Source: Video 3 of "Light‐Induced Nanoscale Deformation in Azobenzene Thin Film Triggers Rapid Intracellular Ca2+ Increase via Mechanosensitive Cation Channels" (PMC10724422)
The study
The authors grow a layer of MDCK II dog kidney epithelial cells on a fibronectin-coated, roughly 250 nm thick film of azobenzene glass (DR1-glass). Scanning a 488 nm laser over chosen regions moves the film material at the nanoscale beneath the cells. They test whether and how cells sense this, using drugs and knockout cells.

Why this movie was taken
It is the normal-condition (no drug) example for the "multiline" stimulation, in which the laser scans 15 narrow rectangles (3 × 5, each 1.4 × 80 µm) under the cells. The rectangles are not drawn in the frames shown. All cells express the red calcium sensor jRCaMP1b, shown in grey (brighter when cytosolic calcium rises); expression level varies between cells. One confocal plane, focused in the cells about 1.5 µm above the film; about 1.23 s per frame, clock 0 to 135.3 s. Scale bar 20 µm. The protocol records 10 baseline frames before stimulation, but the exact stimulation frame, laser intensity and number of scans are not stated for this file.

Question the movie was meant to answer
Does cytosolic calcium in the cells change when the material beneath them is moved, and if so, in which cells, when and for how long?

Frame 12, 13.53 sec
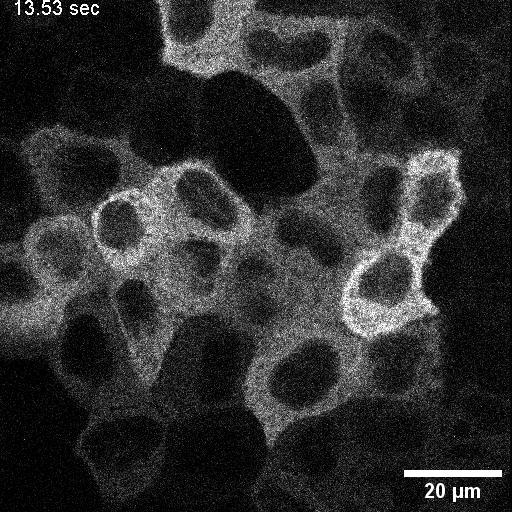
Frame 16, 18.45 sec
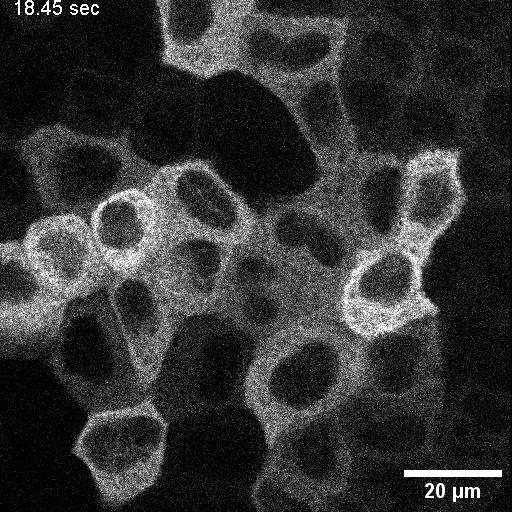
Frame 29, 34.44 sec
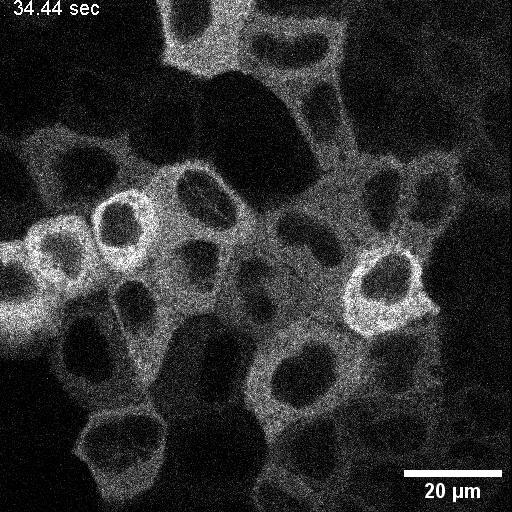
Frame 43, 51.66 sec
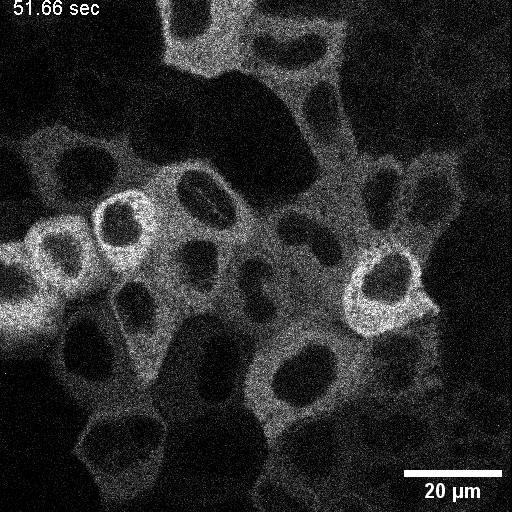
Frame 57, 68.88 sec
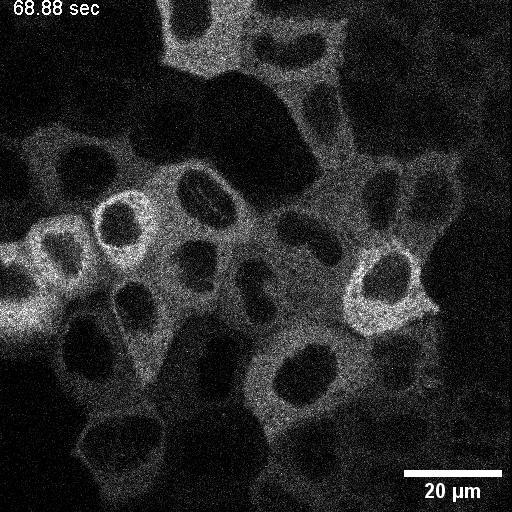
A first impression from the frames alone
Two touching cells respond together, then separate strongly in recovery. Seen: both cells rise at 12.3-13.5 s and reach high signal. The upper one has lost about four fifths of its rise by 34 s, while the lower one remains one of the brightest cells to the end. Established: net calcium reflects entry, ER release, buffering and pumping in each cell; strong gap-junction coupling for calcium should reduce such a difference. Inference: the cells were probably activated by a common stimulus but carry different sustained entry or clearance, or the lower cell sits on more moving film. The difference also argues that free calcium is not equalised across this contact.

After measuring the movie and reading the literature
Touching cells calm down at different speeds
Two touching kidney cells light up with calcium within about a second of each other when the film beneath them is moved, but one loses half of its rise in about 11 seconds while the other still keeps about half of its rise nearly two minutes later.

What could not be tested comes first: no measurement here shows how much film moved under either cell, whether the cells are coupled, or which channel or pump differs. The cause of the split is inference.

The split itself is seen, in one pair and one event. Both cells start to rise at frame 11, with no resolvable delay between them (0.43 and 0.50 of peak). Their baselines are nearly equal and their rises similar (dF/F0 3.0 and 3.9). The upper cell loses half its rise in 11 s and about 84% by 34 s. The lower cell's body has lost about 2% by then and still holds about half at the end. At the border the remaining signal steps from 0.15 to 0.96 over about 6 um. Drift and pixel saturation are small. When the lower cell later passes through the brightness at which the upper fell 6% per second, it falls 0.6-0.7% per second, so sensor saturation alone cannot explain the difference.

Across the field, 18 of 23 clear responders are slow and 5 are fast, the fast ones along the right and lower edges. The paper knows both modes: with a single scanned strip, targets average 83.7 s to half decay and neighbors 19.9 s, a difference kept after amplitude matching. It suggests that multiline responses mix both and attributes slow recovery to sodium entry hampering the sodium-calcium exchanger. Its multiline decay times run from near 0 to about 160 s. The pair is visible in Fig 3B, lowest row. The finding is real and ordinary for this study.

Is the upper cell simply a neighbour? The evidence is divided. Its rise is higher on the left, beside an active neighbour, on frame 11. But Fig 3A draws the scan rectangles across most of it, and onset does not predict recovery: two fast cells start early and some slow cells start late. I put weak direct stimulation with neighbour drive at 40%, and direct stimulation with different entry or clearance at 45%. 'More moving film', as simple coverage, is not supported.

That calcium is not equalised is supported at this one contact. It does not show that junctions are absent: they may pass a trigger and then close, or be outpaced by pumping.

Similar fast/slow differences occur in 2 of 5 other movies opened (thapsigargin, cytochalasin D); three cannot test it. What remains new is small: 3 of 18 responders inside the drawn box recover fast. Sorting multiline cells by true overlap and basal contact would settle whether overlap sets recovery.

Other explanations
1. Lower cell sits on more scanned film (first reader's option): about 5% as simple line coverage. Drawn coverage is similar. Actual film motion under each cell was not recorded.
2. Lower cell overloaded or damaged by light: about 6%. For: highest intensity of the paper's series (346 uW/um2 row of Fig 3B is this field). Against: it keeps its shape, recovers steadily, and 18 of 23 cells are slow.
3. Sensor saturation or expression alone: about 3%. For: flat plateau of about 20 s. Against: baselines nearly equal (31 vs 33) and about tenfold different loss rates at matched brightness. Saturation may lengthen the plateau.
4. Drift, focus, bleaching, display: <1%.
On 'calcium is not equalised': supported at 1 of 1 contact examined, by the step. It does not show absent gap junctions; they could pass a trigger and then close, or be too weak against buffering and pumping (established knowledge; untested). No dye coupling or junction blocker was available.

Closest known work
Nearest: PMC10724422 (source, opened). Same: this pair is visible in Fig 3B, and the two recovery classes are quantified, modelled and said to mix in multiline recordings. Left as new: only the single-pair traces, the border step, and the remark that 3 of 18 responders inside the drawn box recover fast.
PMC10673841 (opened, passages only): jRCaMP1b in neurons; single-cell deformation gives long plateaus spreading by gap junctions. Similar trigger and spread; different cell type, and the passages read give no pairwise recovery split.
PMC5769656 (opened, passages only): wounding MDCK cells mobilises store calcium in neighbours by purinergic signalling, an alternative route to gap junctions; different stimulus.
PMC5226819 and PMC3629559 (search openings only): coupling model harmonising calcium signals; laser-wound flash through gap junctions in fly epidermis. Leads, not tests.

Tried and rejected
Drift, bleaching, focus and 8-bit saturation: too small. Sensor saturation or amplitude alone: against, by matched brightness. Line coverage: not supported by Fig 3A.
Measurements that went against my first reading: (i) 'inside box slow, outside fast' holds only partly: inside 15 slow, 3 fast; patches outside 3 slow, 2 fast; two of the three slow outside patches belong to cells whose bodies reach the box, but the third (far-left cell, 54 s) appears to lie beside it. (ii) Onset timing does not separate fast from slow cells, which lowered the neighbour-driven reading from 60% to 40%. (iii) The lower cell's right rim has a 46 s half-time. (iv) By the paper's raw definition the upper half-time is 17 s (no halving in the lower).
Box position in other movies is assumed, so inside/outside counts there were not used.

